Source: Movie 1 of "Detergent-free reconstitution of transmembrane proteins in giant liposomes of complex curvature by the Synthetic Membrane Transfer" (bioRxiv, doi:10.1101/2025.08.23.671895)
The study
The authors test a detergent-free way of delivering transmembrane proteins to giant unilamellar vesicles (GUVs, cell-sized artificial liposomes). The protein is held in styrene-maleic acid (SMA) polymer particles. These are placed in the inner solution of droplets, which become GUVs as they sink through an oil/water interface. No living cells are involved.

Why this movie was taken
It belongs to the basic description of GUVs made with Mic10, a hairpin membrane protein of the mitochondrial MICOS complex. The protein is purified Drosophila Mic10b fused at both ends to the two halves of split GFP. The GUV is spherical, not reshaped with DNA nanostars. Only GFP fluorescence from Mic10 (green) is shown; there is no separate membrane or brightfield channel. Single panel, epifluorescence time lapse, 1/3 frame per second (one frame every 3 s). The file opens with a text card. The Mic10 concentration used for this movie is not stated, and no scale bar or clock is visible in the frames seen.

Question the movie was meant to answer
How is the Mic10 signal distributed in the GUV, and does that distribution change over time?

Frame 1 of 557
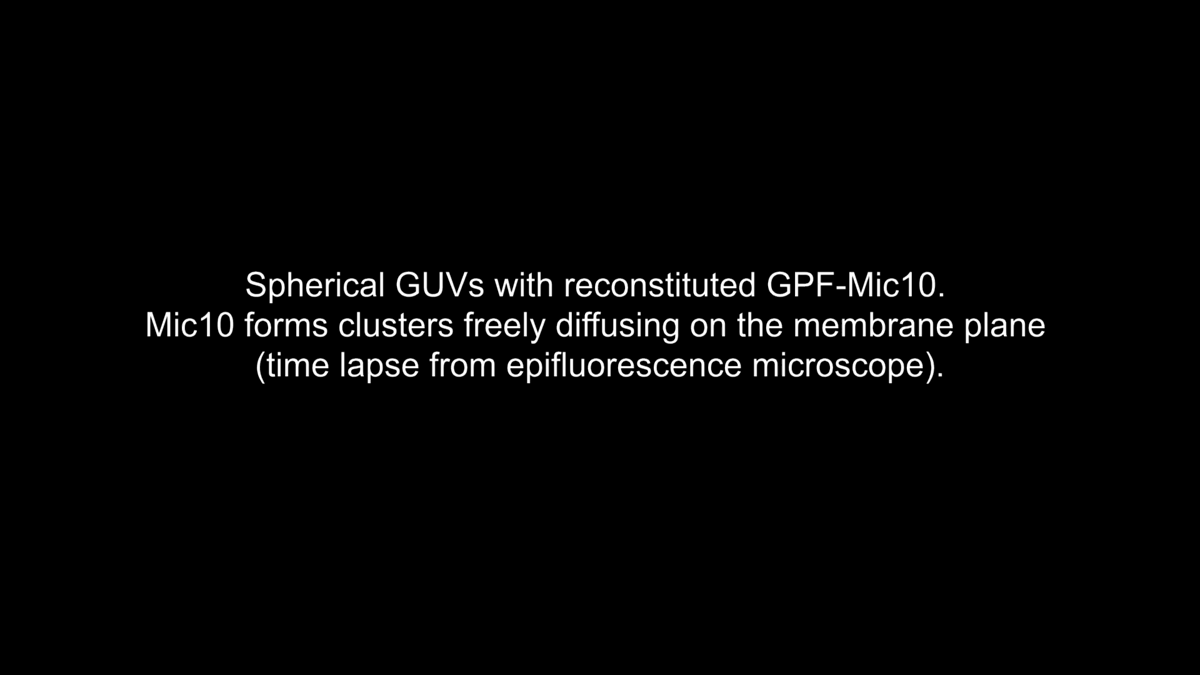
Mic10 is a small membrane protein that, in mitochondria, helps build the MICOS complex at crista junctions, the necks where the inner membrane bends sharply into cristae. Its two transmembrane segments form a hairpin with both ends on the same side of the membrane. Work in yeast and other systems shows that it oligomerises through glycine-rich motifs and that these oligomers bend membrane. Here Drosophila Mic10b sits in a GUV, with no other MICOS partners or cardiolipin-shaping machinery from the cell. SMA particles carry it inside the droplet and should release it into the bilayer. A split-GFP half on each end lights up when the halves join, which a hairpin favours; pairing between neighbouring molecules could also give signal, so GFP alone does not prove the fold.

The experiment asks whether Mic10 spreads evenly or self-assembles, and whether its assemblies move. In a fluid bilayer, clusters should wander by Brownian motion, and might meet and merge; protein stuck in the lumen or in aggregates would behave differently.

No vesicle is visible yet, only the opening card, so the state of the protein cannot be judged. The card's statement that Mic10 forms freely diffusing clusters is the authors' conclusion, still to be tested against the frames.

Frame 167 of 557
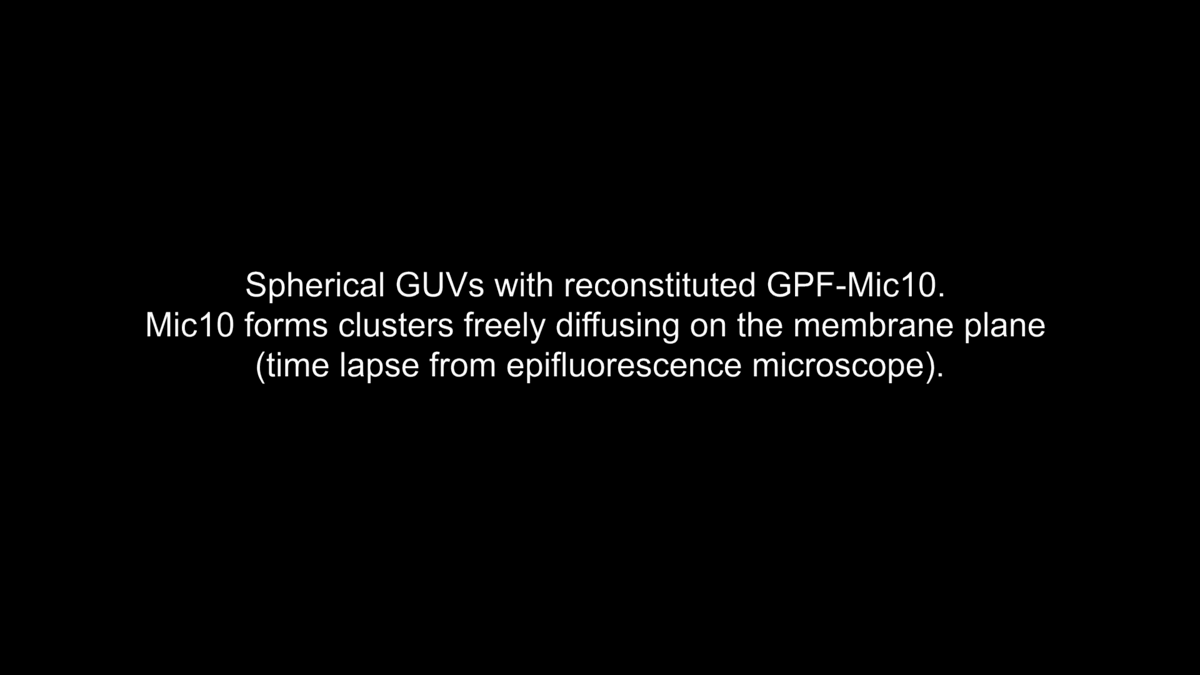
The GUV and its Mic10 have still not been shown: the opening card is unchanged, so this interval says nothing about whether the protein is clustered, evenly spread or moving. The file frames that have passed should not be counted as experimental time, because a held title card records no membrane behaviour; the 3 s interval can apply only once the vesicle recording begins.

The test therefore stays open. If Mic10 clusters are embedded in a fluid bilayer, GFP spots should keep to the vesicle surface and change position relative to one another between frames. Spots that all turn together would instead suggest the whole vesicle is rotating, and spots crossing the interior could be either lumenal aggregates or clusters on the upper or lower membrane, which epifluorescence overlays in one image.

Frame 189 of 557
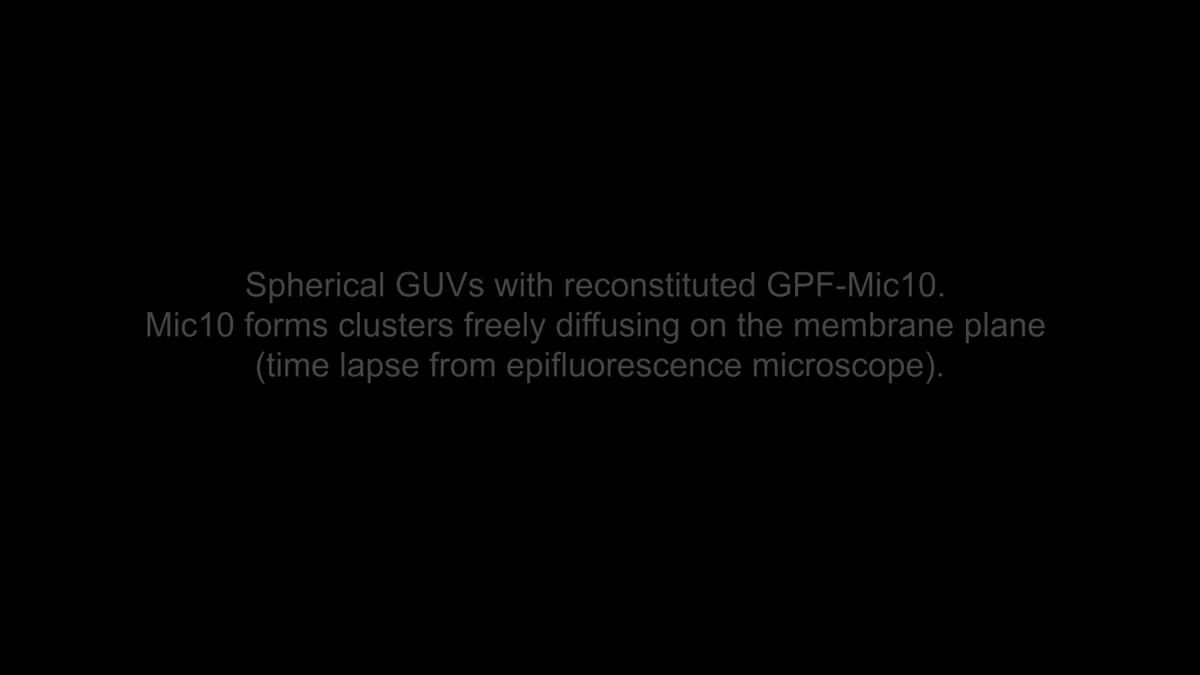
The GUV and its Mic10 are still out of view: only the title card is fading out, so the dimming is an edit and not bleaching or loss of GFP signal. Nothing can yet be said about clustering or mobility, and the recording presumably begins after the fade.

When the vesicle appears, its first view will matter in its own right. Mic10 was delivered while the GUV was being made, so any clusters present at the start must have formed before imaging, either by oligomerisation in the bilayer or by arriving already aggregated with the SMA particles. Cluster movement along the membrane would show that they are mobile there, but would not by itself tell these two origins apart.

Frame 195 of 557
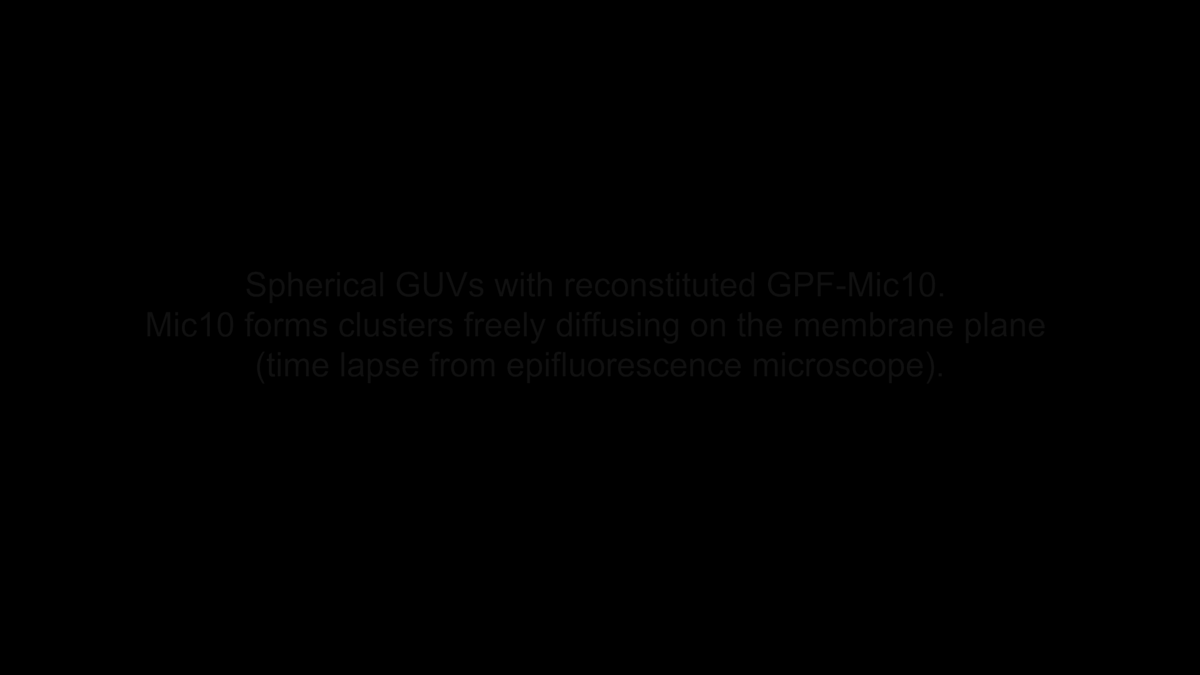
The GUV and its Mic10 are still not shown. The card has almost faded out, and even strong brightening reveals only its text, with no GFP signal from a vesicle beneath it, so this interval adds no evidence about clustering or mobility.

The 3 s sampling will limit what can be read from the first vesicle frames. In other GUV work, membrane proteins typically diffuse at around one to several square micrometres per second, and theory for fluid bilayers predicts that this falls only weakly with size while an inclusion stays small. A small Mic10 oligomer could therefore travel a few micrometres between frames and be hard to follow as one object. Spots that can be tracked from frame to frame would probably be larger or slower assemblies, while fast, small oligomers could blur into an even membrane signal.

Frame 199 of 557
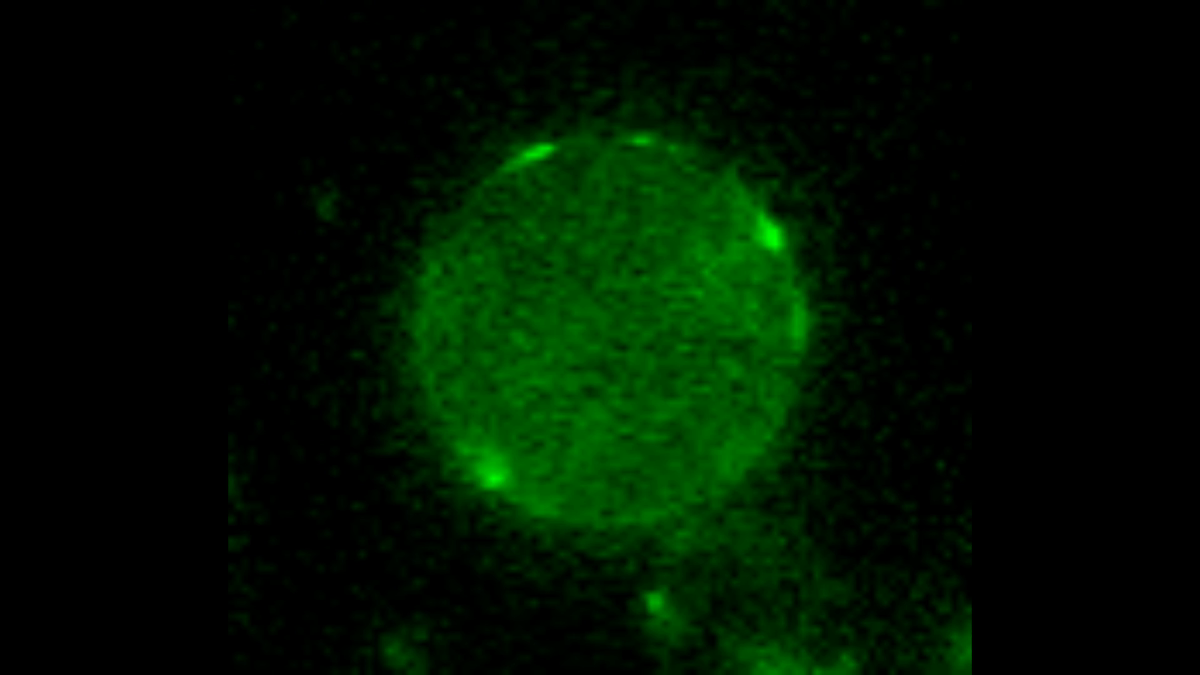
Mic10 is already unevenly distributed when the GUV first comes into view. Several concentrated GFP patches sit on the vesicle outline, some drawn out along the membrane, with a weaker, fairly even signal between them and across the interior. Their position at the edge favours membrane-bound assemblies over aggregates loose in the lumen. The elongated ones may be flat patches seen edge-on, or clusters that slid along the membrane during the exposure.

The even signal probably combines dispersed Mic10 in the upper and lower membrane with protein still in the lumen, perhaps in SMA particles. A purely membrane-bound pool should give a stronger rim than the faint one between clusters, but epifluorescence blur prevents a firm split.

The vesicle remains round, so these clusters cause no visible large-scale bending, though curvature on the nanometre scale of crista junctions would be unresolved. GFP-positive material outside may be other vesicles or protein debris. One view cannot show mobility.

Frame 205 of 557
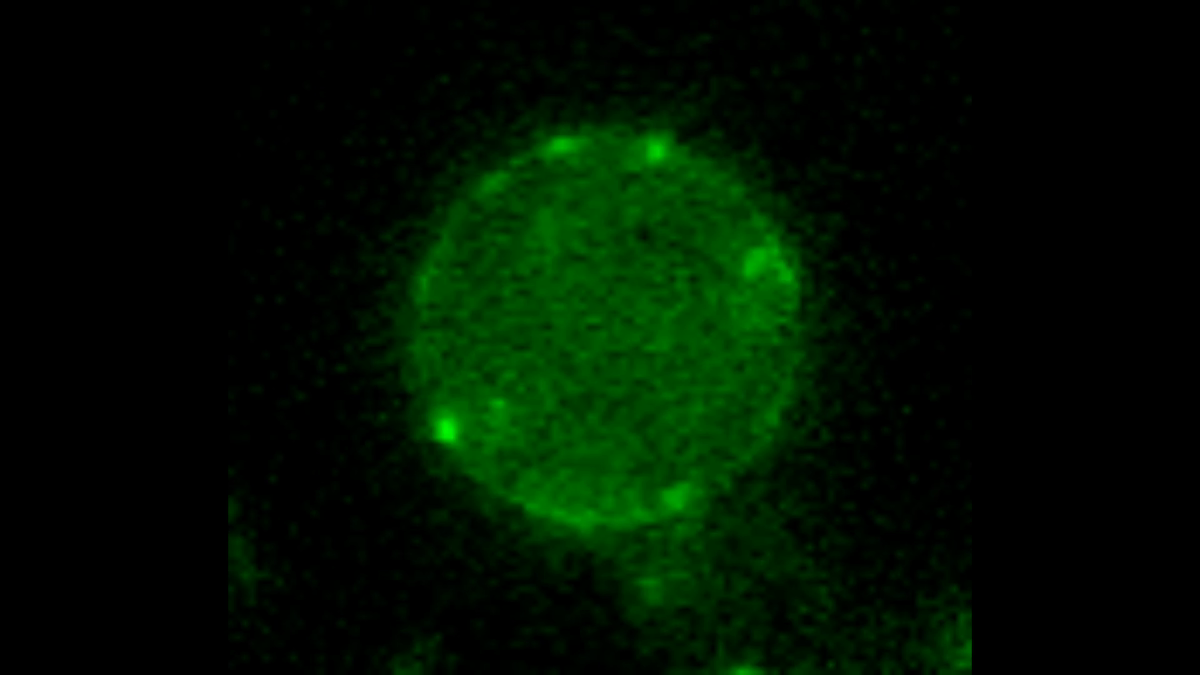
Mic10 clusters have rearranged along the GUV membrane, the first sign that they are mobile. The lower-left cluster has probably slid clockwise along the rim by about 20 degrees to become the compact, bright spot there now, with a weaker spot just inside it. A distinct cluster has appeared at the lower right edge, perhaps by moving into focus. On the right, the single patch is now two spots, one just inside the outline, more likely on the upper or lower membrane curving out of focus than free in the lumen.

Most plausible matches share the same clockwise sense, so some rotation of the whole vesicle cannot be excluded. The lower-left cluster seems to move farther than the top pair, which suggests independent diffusion as well, though identities are uncertain across this gap. No merging can be claimed, since clusters can leave or enter focus between exposures.

The file holds each exposure for six frames, so this is a single 3 s step: clusters cover a visible part of the circumference between one exposure and the next.

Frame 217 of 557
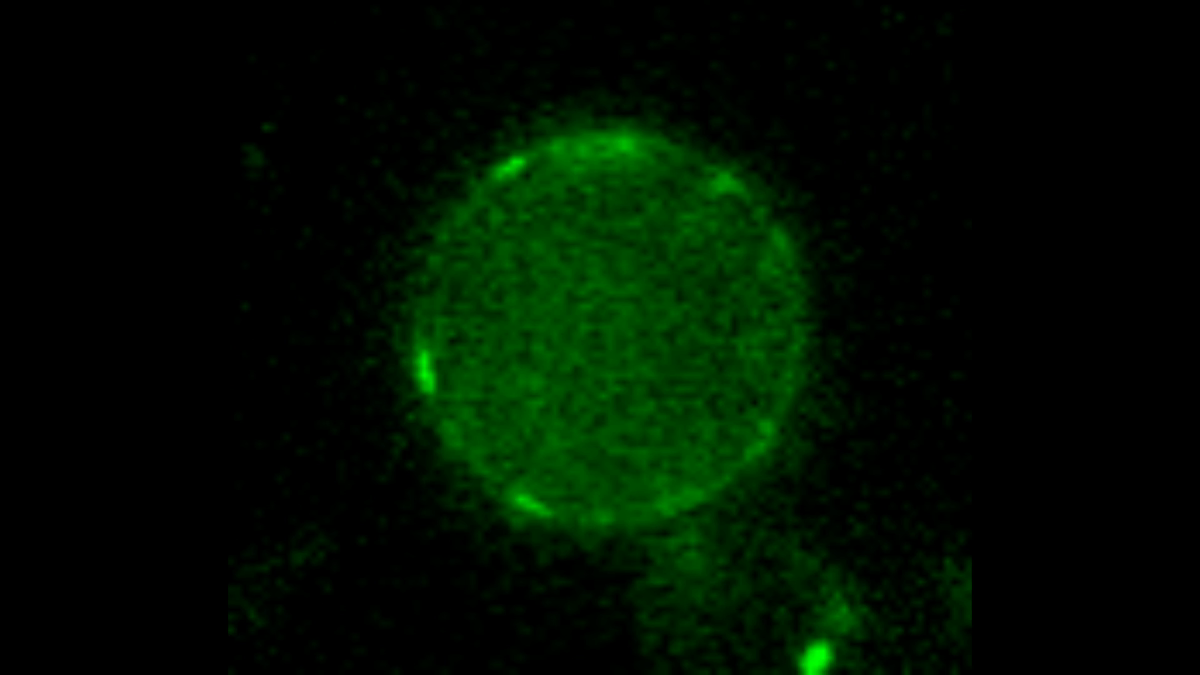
Mic10 clusters keep redistributing over the GUV surface, and the pattern now fits independent diffusion in a fluid bilayer better than the shared clockwise turn I suggested earlier. At first, the bright lower-left cluster leaves its place and a bright one appears near the bottom, while the clusters at the top and lower right barely shift. Simple in-plane rotation would have carried all of them together, although rolling out of the focal plane could still contribute.

By the end, bright clusters line the left and upper-left membrane and the lower-right one has faded. They probably arrived from above or below focus, but jumps this large make identities uncertain, and no merging or splitting can be claimed. Several now lie stretched along the rim, supporting membrane-bound patches seen edge-on or sliding during exposure.

The even interior signal persists, so a dispersed pool probably coexists with the clusters. Because the file repeats exposures, this interval probably covers about 6 s.

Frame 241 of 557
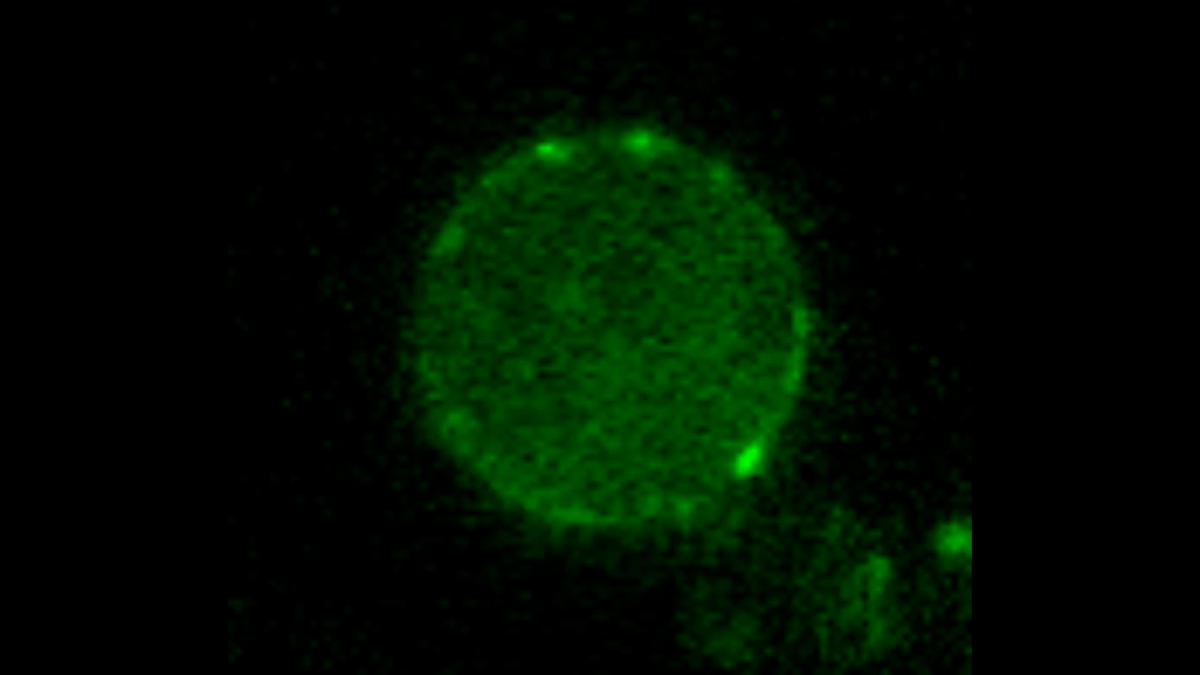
Mic10 clusters keep wandering over the GUV membrane, and their motions still do not fit a single in-plane rotation. Clusters near the top stay within a small arc, while the left one appears to slide down toward the lower left, then sits inside the outline and fades. Since the rim stays round, it has probably moved onto membrane above or below focus, though detachment into the lumen cannot be excluded. On the right, a long patch appears along the rim and fades, and a compact cluster then brightens farther down, perhaps the same one.

At the top, several patches give way to one bright spot, then to separate spots again. This fits clusters passing close or overlapping in projection better than stable fusion, although coming apart is also possible. No net coarsening shows over these roughly 12 s. Dispersed interior signal persists, and the outside material changes position independently of the GUV, so it is probably not firmly attached.

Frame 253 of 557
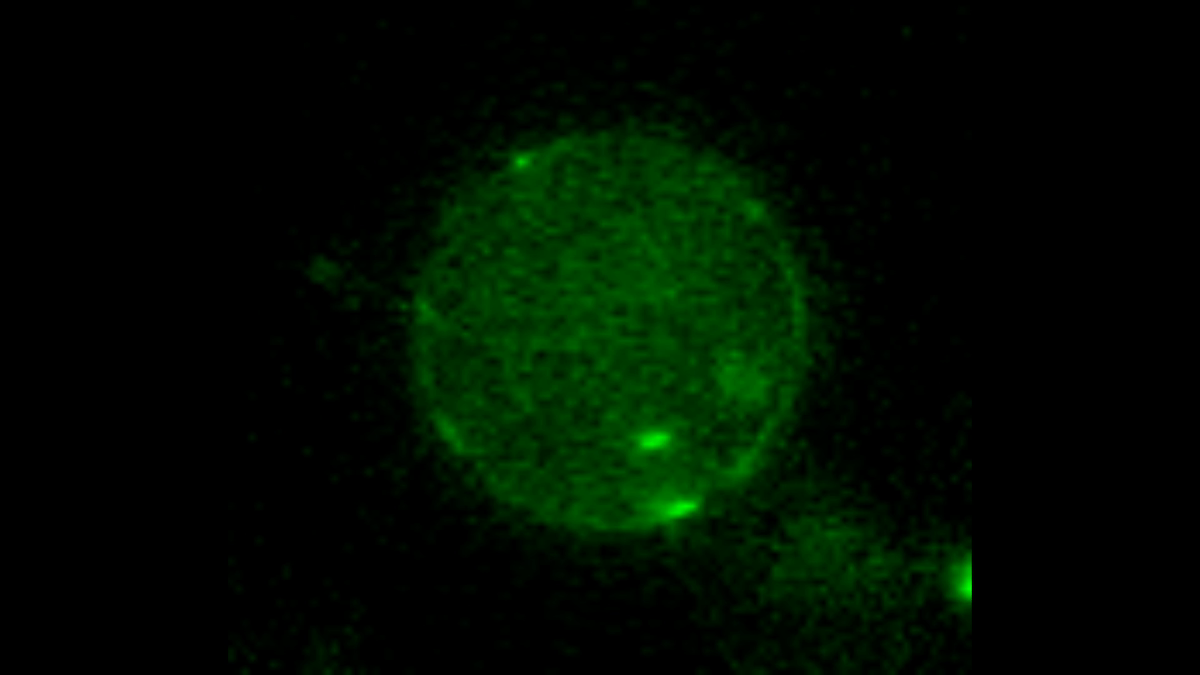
Mic10 clusters keep moving along the GUV membrane, but one bright assembly now seems to lie inside the vesicle. The lower-right cluster first stretches along the rim. The brightest rim signal then sits nearer the bottom, probably because that cluster slid there, although a faint patch remains behind and a neighbour could have moved in. The bright spot near the top also shifts clockwise, then is lost. These two clusters therefore share a sense here, so a small turn of the whole vesicle may contribute, but the upper-left signal shifts the other way at first, as independent diffusion allows.

A broad haze inside the right edge shrinks and shifts inward, as expected for a cluster on membrane above or below focus. In contrast, the new spot well inside the outline is compact and as sharp as those on the rim, although it lies about as far from the rim as that haze. It is therefore probably near the focal plane, in the lumen or on a small internal vesicle, which weakens my earlier tendency to assign interior spots to out-of-focus membrane. A cluster on the upper or lower membrane remains possible if depth of field is large. This spans about 6 s.

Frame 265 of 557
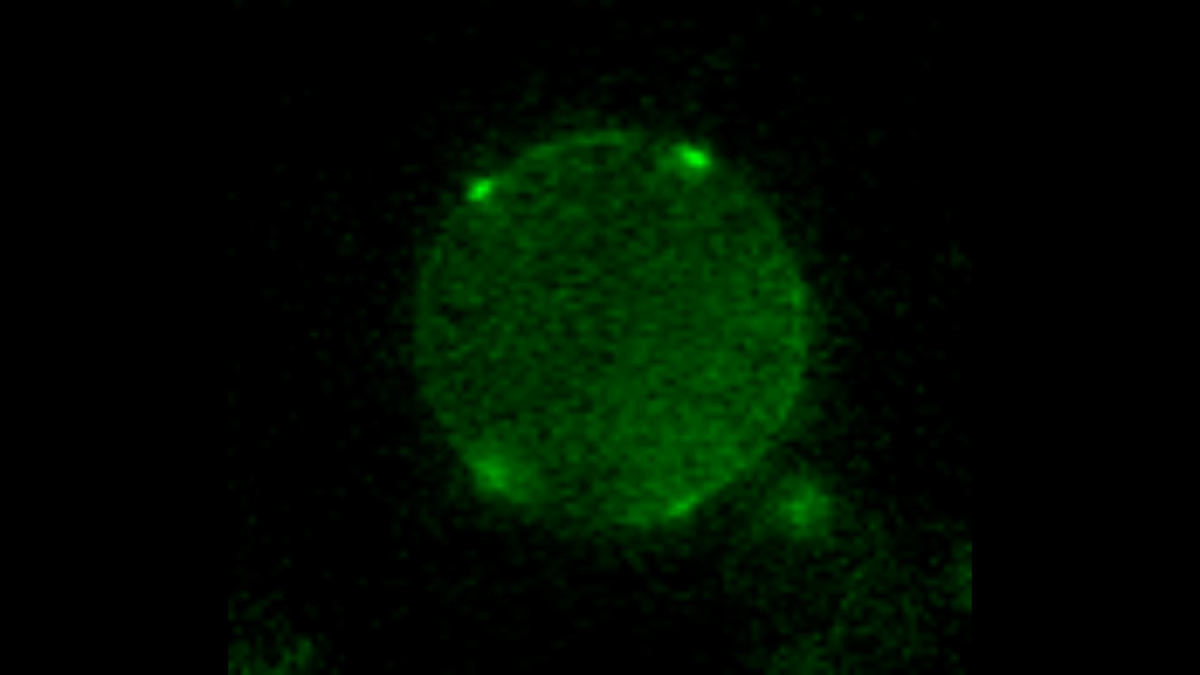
Mic10 clusters continue to diffuse independently. At first, the upper-left cluster slides counterclockwise along the membrane while the bottom one slides clockwise, which simple in-plane rotation cannot produce. The bottom cluster then probably goes on to the lower left, where a broader, blurred spot suggests it has moved partly out of focus. A bright cluster also appears at the upper right, perhaps carried in from above or below focus.

The sharp spot inside the vesicle gives way to a hooked signal extending outward to the lower right rim, and then that disappears. This is probably the same cluster, its path smeared as it moved during the exposure, though two or more neighbouring clusters could make the same shape. If it is one cluster, its arrival at the rim makes membrane above or below focus as plausible as the lumenal location I favoured earlier, although a lumenal aggregate hitting the membrane remains possible. The rim remains round, and no lasting merger is visible over these roughly 6 s.

